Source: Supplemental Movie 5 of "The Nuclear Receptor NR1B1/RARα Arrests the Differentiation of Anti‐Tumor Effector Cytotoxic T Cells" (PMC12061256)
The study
The authors use mouse CD8 T cells that are normal (WT), lack RARα (RARα-KO) or over-express it (RARα-TG), give them a chimeric antigen receptor (CAR) against human CD19, and co-culture them with mouse tumor cells expressing human CD19 (B16 melanoma or MC38 colon adenocarcinoma).

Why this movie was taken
It is one of eight movies from the live-imaging cytotoxicity assay (IncuCyte, 10x). Tumor cells were seeded 24 h before imaging, and CAR-T cells were added at set ratios. Grey is the transmitted-light image. Red marks objects positive for a caspase-3/7 reagent (dying cells) and at least 150 µm² in area, a cut-off meant to exclude dead T cells. Single panel; one image per hour, printed clock from 0 h to 16 h; scale bar 400 µm, field 1.75 x 1.29 mm. The file does not state the tumor line, the T cell genotype or the ratio; it may be a control without T cells.

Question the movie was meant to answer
Do caspase-positive tumor cells appear in this well, how many, and when?

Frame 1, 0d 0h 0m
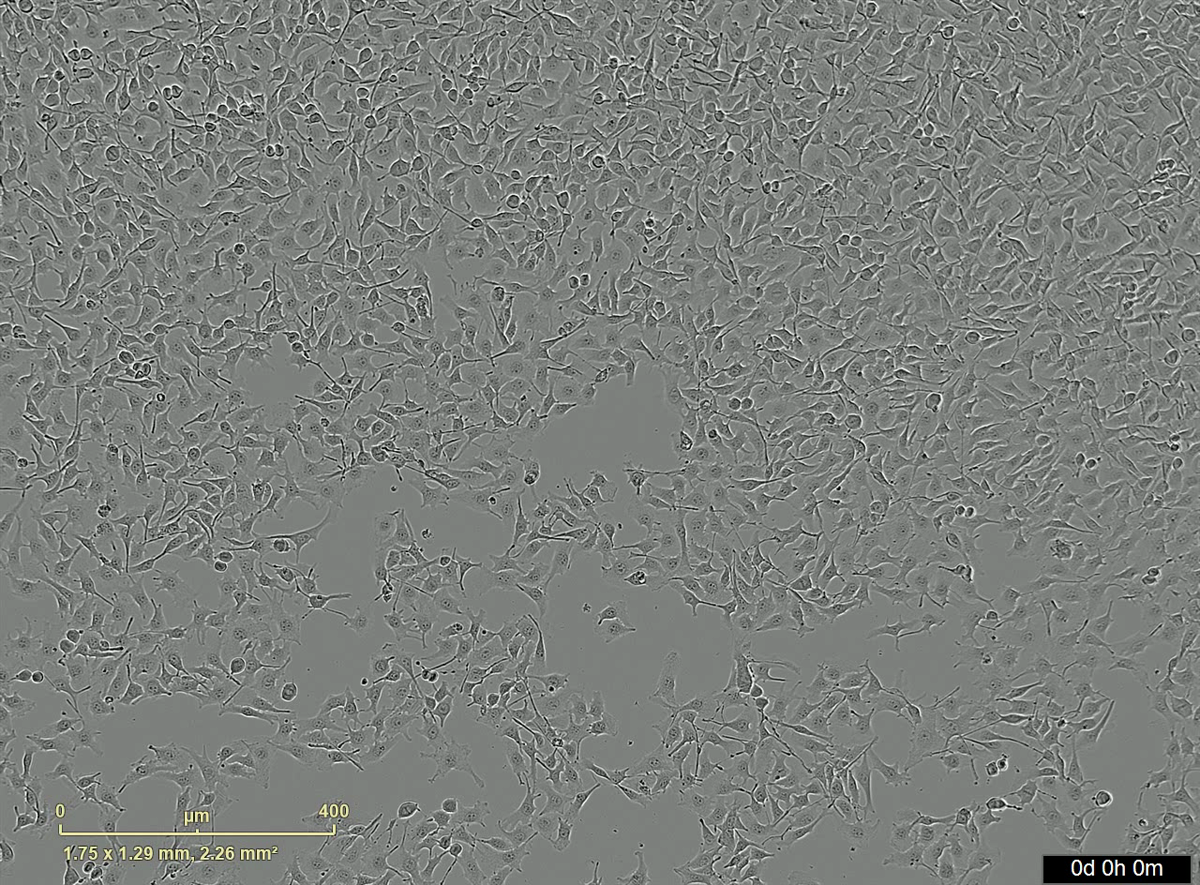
The system is an adherent mouse tumor layer carrying human CD19, the antigen that CAR-T cells recognise. In other work, a CAR-T cell that binds CD19 forms a synapse and releases perforin and granzymes (PMC6470706). Granzymes and, more slowly, Fas ligand (PMC10837176) can activate caspase-3/7 in the target, which then shrinks, blebs and detaches. The caspase reagent reports that step, so the experiment asks whether, when and in how many tumor cells it occurs. If no T cells were added, the well would instead show background death.

At 0 h the tumor cells look viable. A day after seeding they are well attached, spindle-shaped or polygonal with long processes, and many have flat bodies with visible nuclei and nucleoli. They are nearly confluent in one half of the field and form looser networks around cell-free gaps in the other, so there is still room to spread and divide. Scattered round cells about 20 µm across, some in pairs, are probably in mitosis or just divided, though a few granular ones could be dying.

No object is caspase-positive and no T cell population is visible, but this frame is probably a baseline taken before anything was added. Three companion wells that do receive T cells also show none at 0 h, and no positives. The reagent may therefore not be in yet, so zero here does not prove that no cell is dying, and it does not tell whether this well will get effectors.

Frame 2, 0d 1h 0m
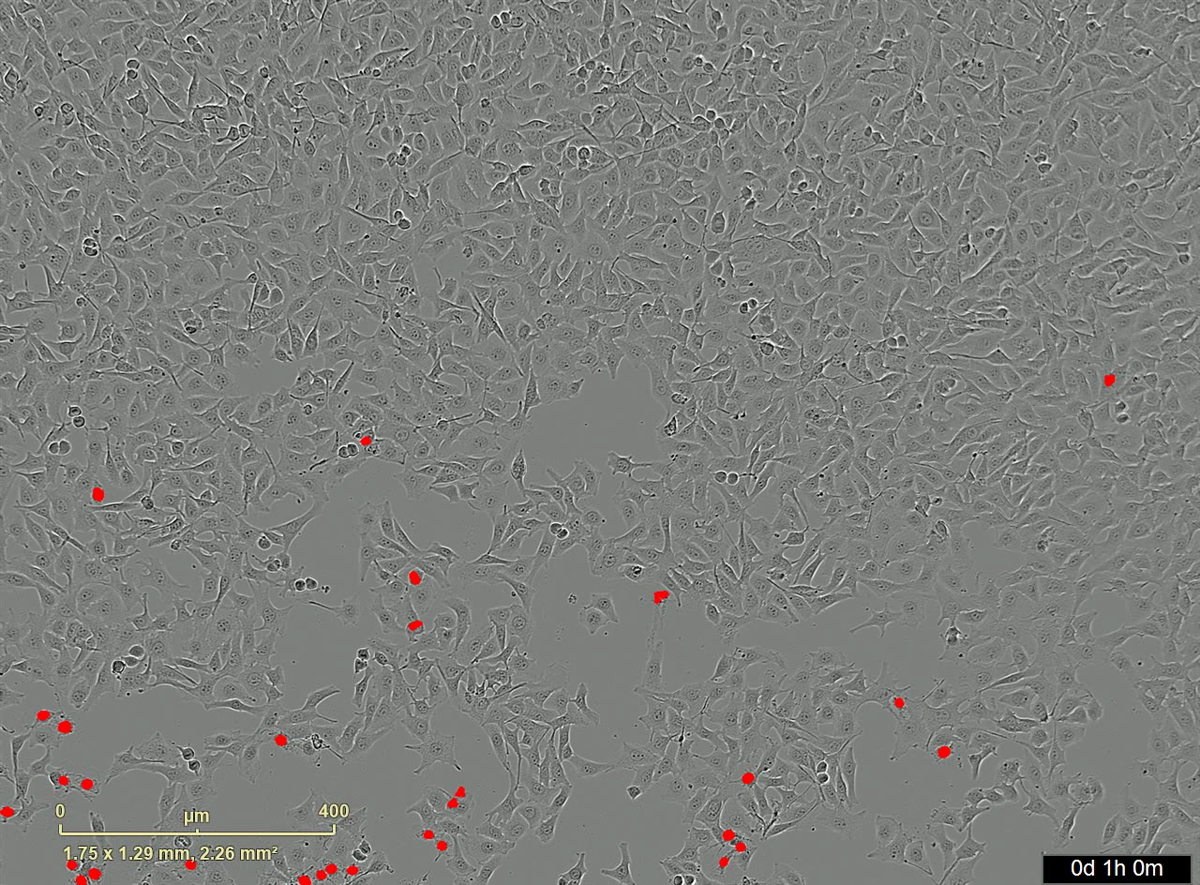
Caspase-3/7 activity is now detectable in a small minority of the layer: about 30 objects pass the size cut-off, against none at 0 h. Nearly all lie in the sparse half, mostly toward its outer edge, with several in pairs or small groups, while the dense half is almost free of them. At most of the marked sites I could compare, an ordinary attached, nucleated cell stood at 0 h. Many now hold a compact, granular or spiky body, consistent with tumor cells that collapsed within the hour.

T cells are a poor explanation, because none have arrived. In three companion wells that received them, small round lymphocytes already carpet the layer at 1 h, and nothing like that is present here. Those wells show only 6 to 43 positives at this time, so about 30 is within the range of first-hour death in the assay. Stress from opening the plate and changing or adding medium, to which sparse cells may be more exposed, is the likelier cause. Reagent entry may also add to the jump, since 0 h was probably a baseline image.

Most tumor cells look healthier: their stubby, retracted processes have given way to flatter, broader bodies, probably recovery from handling or cooling. The companion wells flatten too, so T cells are not needed for it. Paired round cells without caspase signal suggest that division continues.

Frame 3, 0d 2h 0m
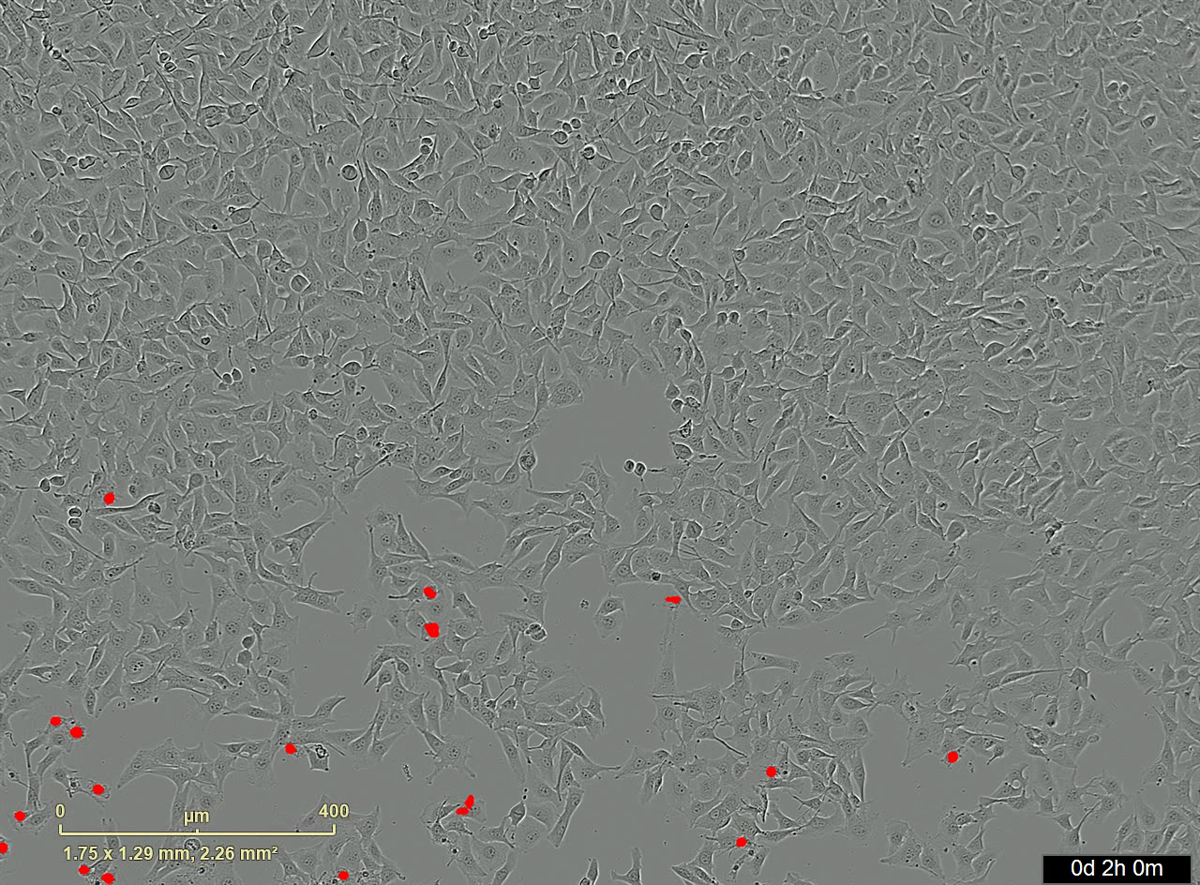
Caspase-driven death is not spreading: the first-hour group is fading without clear replacement. About 18 objects now pass the cut-off, down from about 30, and nearly all match ones seen an hour ago once a slight field shift is allowed for. That shift may also have carried a few edge objects out of view. Other dying cells have probably leaked cleaved reagent, broken up, detached or shrunk below the size threshold; recovery from caspase activation is less likely.

An early pulse without recruitment fits a brief stress in the first hour better than CAR-T killing, where engaged T cells usually add new targets over hours. Slow killing is also unlikely, because the layer still carries no lymphocyte population like the one covering the companion wells that received T cells. At most a very few effectors could be hidden here.

Meanwhile the tumor cells keep proliferating. Several round pairs from 1 h have been replaced by flat, attached cells, consistent with daughters re-spreading after mitosis, and new caspase-negative pairs have appeared where flat cells lay before. The layer remains essentially intact.

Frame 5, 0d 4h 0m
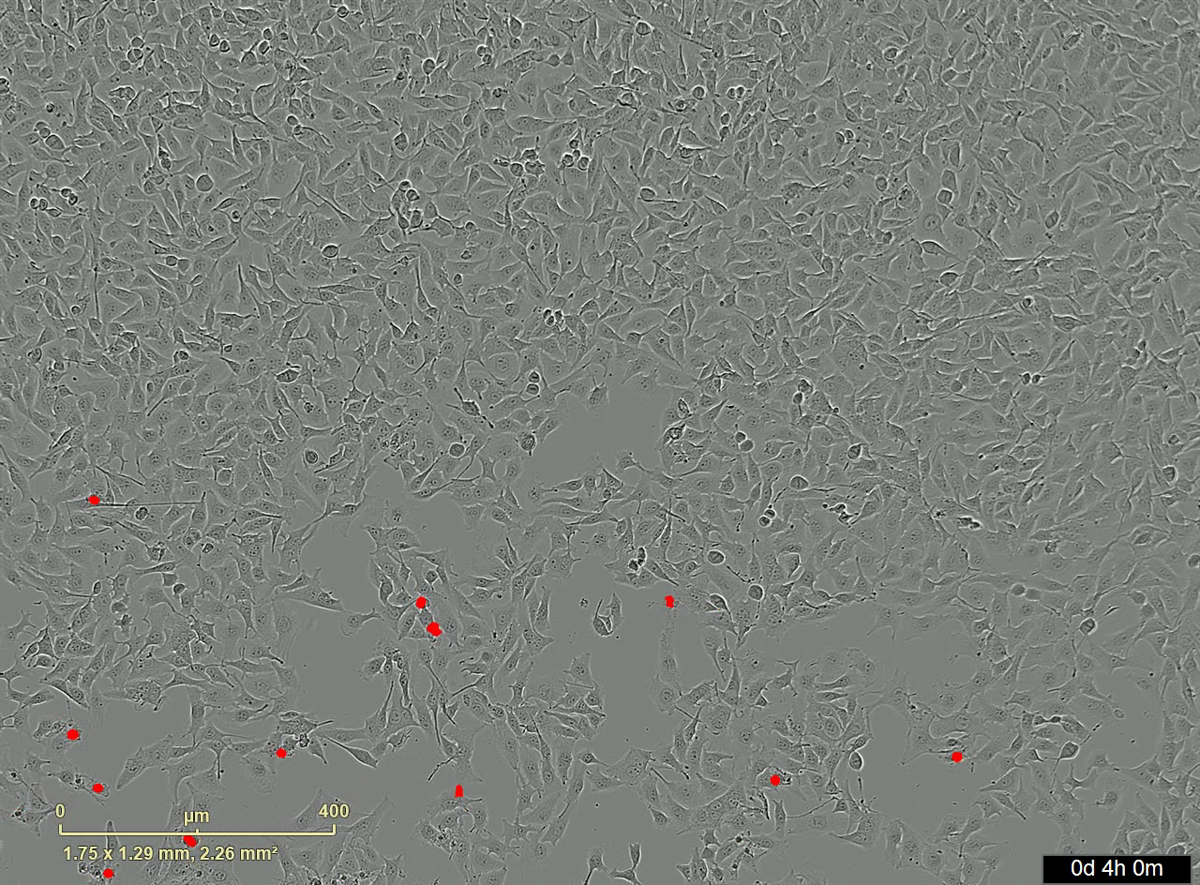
The tumor layer still shows no wave of caspase-driven killing. Caspase-positive objects fall further, from about 18 to 16 at 3 h and 12 at 4 h, and nearly all the survivors trace back to 2 h. The clearest fresh death is in the sparse half: a tumor cell that was flat at 0 h had rounded up by 1 h, stayed round and negative at 2 h with a bar-like structure inside, and is caspase-positive at 3 and 4 h. It may have died in mitosis, but that is a guess. A body in the dense half is positive only at 3 h, yet lies within about 15 µm of one seen at 1 h, so it is probably the same remnant flickering at the size cut-off.

The persistent bodies stay compact and lie on or beside attached cells. They are probably apoptotic remnants stuck to neighbors, or perhaps engulfed by them. Granular clumps around some are more likely fragments or vacuolated cells than lymphocytes, because they look unlike the small, separate T cells that cover the companion wells. By 4 h those wells already hold about 60 to 570 positives.

Living tumor cells keep moving and dividing. A round pair in the central gap at 2 h has given way to spread cells, as expected of re-attaching daughters, while new caspase-negative pairs round up elsewhere. Proliferation thus appears to outpace detectable death, which fits a control without T cells.

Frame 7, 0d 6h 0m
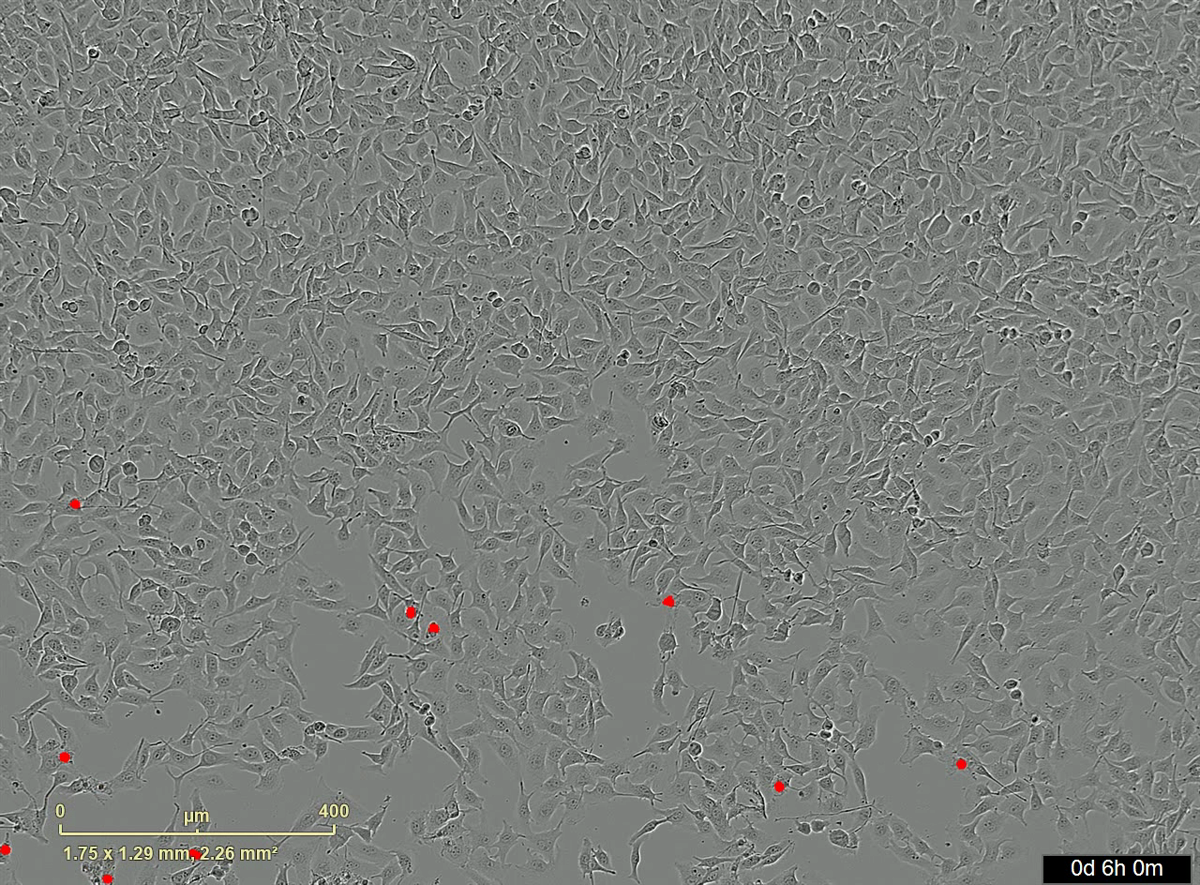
The tumor layer is still growing, and caspase-driven death remains at a low residual level. The count drops from 12 to 6 at 5 h and returns to 10 at 6 h, but this is not a pulse of killing: several bodies missing at 5 h reappear in nearly the same places, as expected of remnants hovering around the size cut-off or field edge. The only unmatched object at 6 h lies at the extreme edge and may have drifted into view. I therefore see no clear new death. Three older bodies stay negative, and where one of them was, a granular clump is still present among the cells. That remnant has probably lost reagent or fallen below the cut-off rather than detached.

Living cells are closing the open spaces: spread cells now occupy much of the central gap and narrow the neighboring ones, consistent with migration plus spreading of daughters. Fresh caspase-negative round pairs indicate continued division. Six hours without recruitment of new targets strongly favors a no-T-cell control: companion wells covered with T cells have about 130 to 1,000 positives by now, while this layer has neither.

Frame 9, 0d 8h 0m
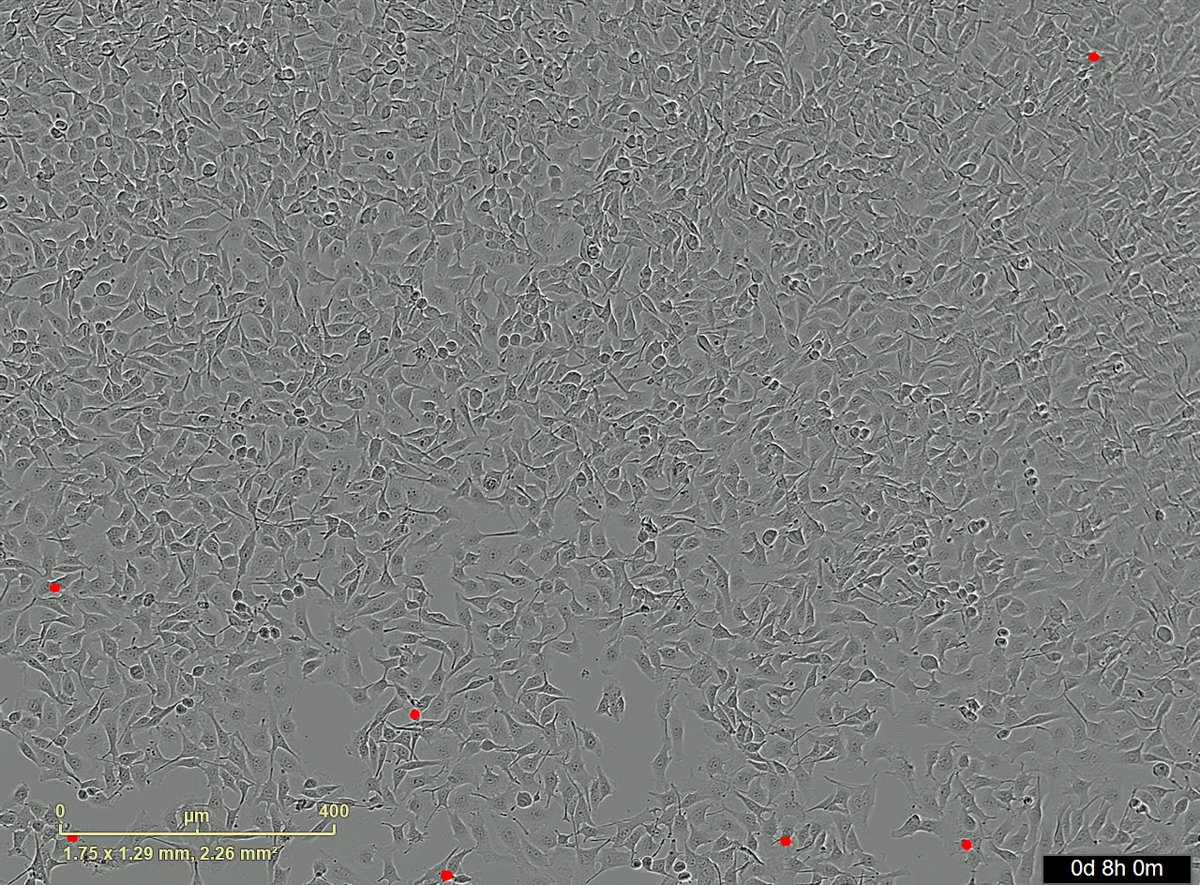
The tumor layer is still proliferating, and caspase-driven death stays sporadic. The count goes from 10 to 9 at 7 h and 7 at 8 h. An edge body and one other are negative by 7 h, while one remnant last positive at 4 h becomes positive again at 7 h, with a granular clump marking its place in between. By 8 h the field has shifted by about 100 µm, so two bodies near the sparse edge probably left view rather than faded. The re-crossing remnant is negative again, and a tight pair is reduced to one positive object, through fading or merging. Five bodies persist in matching places among attached cells, as expected of lingering apoptotic remnants.

Two positives are unmatched at 8 h. The one in the dense half lies in tissue just brought into view, so its onset is unknown. The other, at the sparse edge, may be one fresh death or a remnant recrossing the size cut-off. Neither shows recruitment of neighboring targets.

Allowing for the shift, cells have really narrowed the gaps, and new caspase-negative round pairs suggest ongoing mitosis. Eight hours without spreading death, and without a visible T cell population, fits a no-T-cell control: companion wells with T cells have about 300 to 1,100 positives by now.

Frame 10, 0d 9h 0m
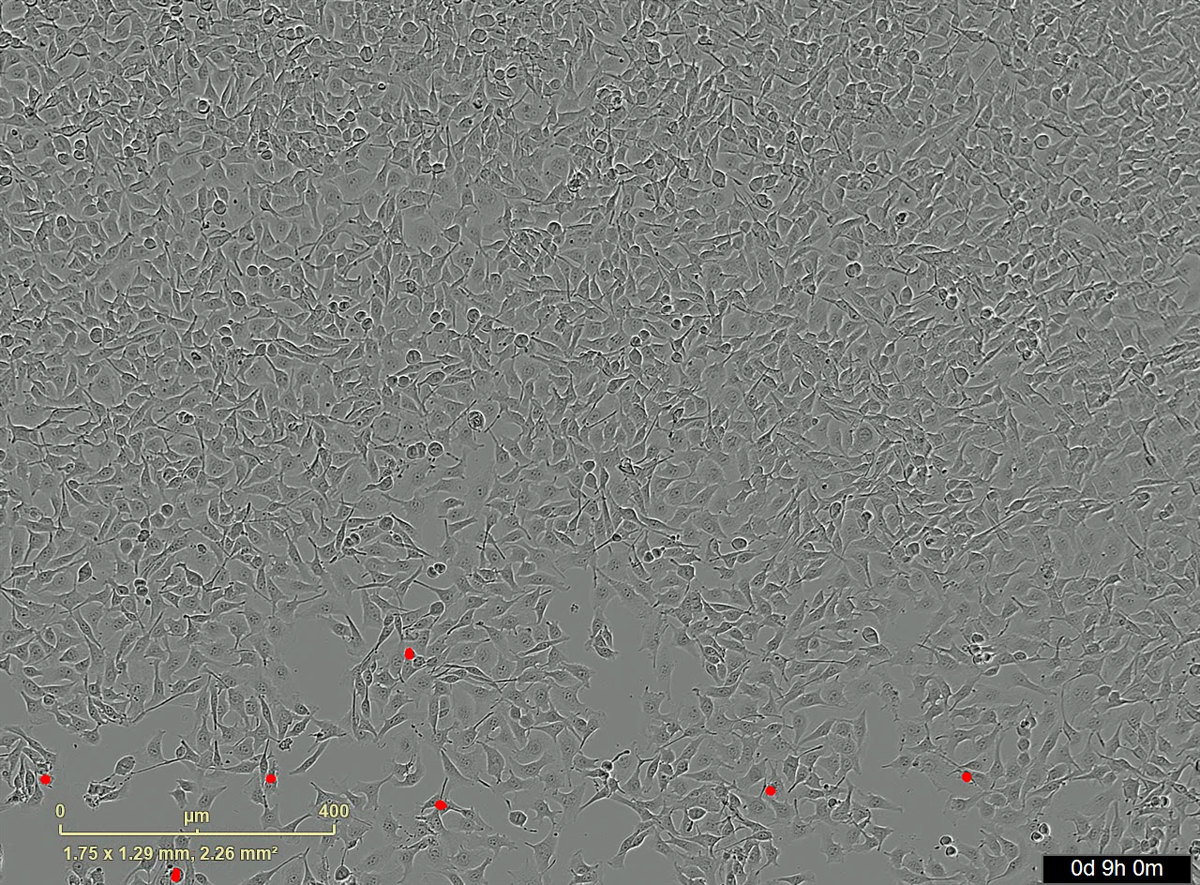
The tumor layer keeps dividing without any wave of caspase-driven killing. The count stays at 7, but the tissue has shifted about 90 µm, bringing more of the sparse edge into view and making the layer look thinner than it is. Five positives match bodies seen at 8 h, as expected of persistent apoptotic remnants. One dense-half positive probably left view, while another, well inside the field, is no longer positive, probably through fading or fragmentation.

The two that were not positive at 8 h are probably old remnants as well, because each lies within about 20 µm of a body seen at 7 h. One had been carried out of view and has returned: it is probably the rounded cell that turned positive at 3 h. The other, beside a thin cell near the sparse edge, is the granular clump that was also positive at 4 and 7 h, recrossing the size cut-off. There is thus no clear new death, and neighbors are not recruited.

Division continues: a large round cell with a bar-like structure at 8 h has given way to a tight pair within about 40 µm, consistent with cytokinesis though not proven at hourly frames, while several earlier pairs have given way to flat cells. With no T cells in sight, a no-T-cell control remains the best reading.

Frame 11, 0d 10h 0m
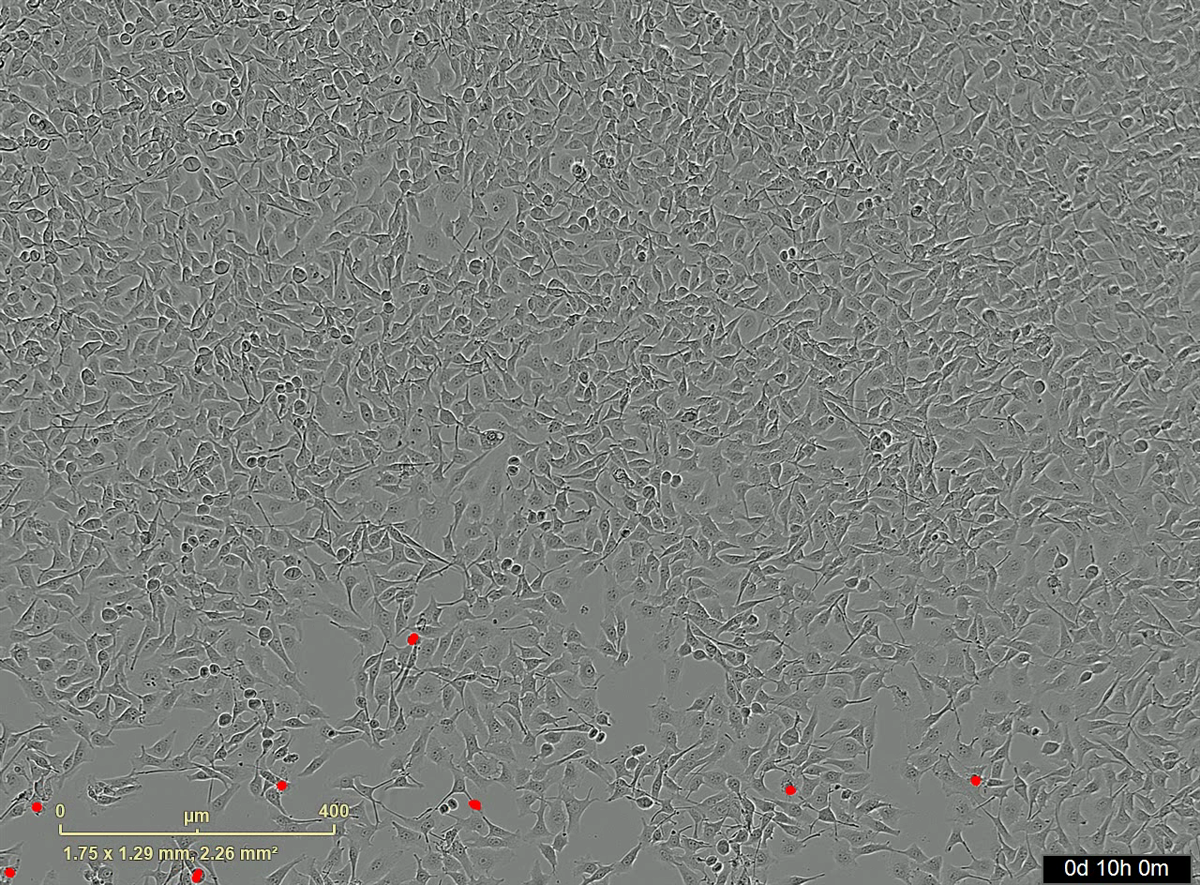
The tumor layer continues to divide, with still no spreading caspase-driven death. Tissue shift is small this hour, so objects can be followed directly: all seven positives at 9 h have a plausible match at 10 h. The two that had regained signal or come back into view at 9 h are among them, which supports lasting remnants rather than brief flickers. The count rises to 8 only because of one body at the extreme edge, which may be a fresh death or may have just entered view.

A few positives have moved tens of micrometers relative to the tissue, probably as remnants pulled along by the cells they stick to, since their neighbors remain attached and spread.

Mitosis is now better supported: one rounded, caspase-negative cell near the sparse zone shows a dark bar resembling a metaphase plate, and several new round pairs lie nearby. Some earlier round cells have given way to spread ones. With no T cell population visible, a no-T-cell control remains favored.

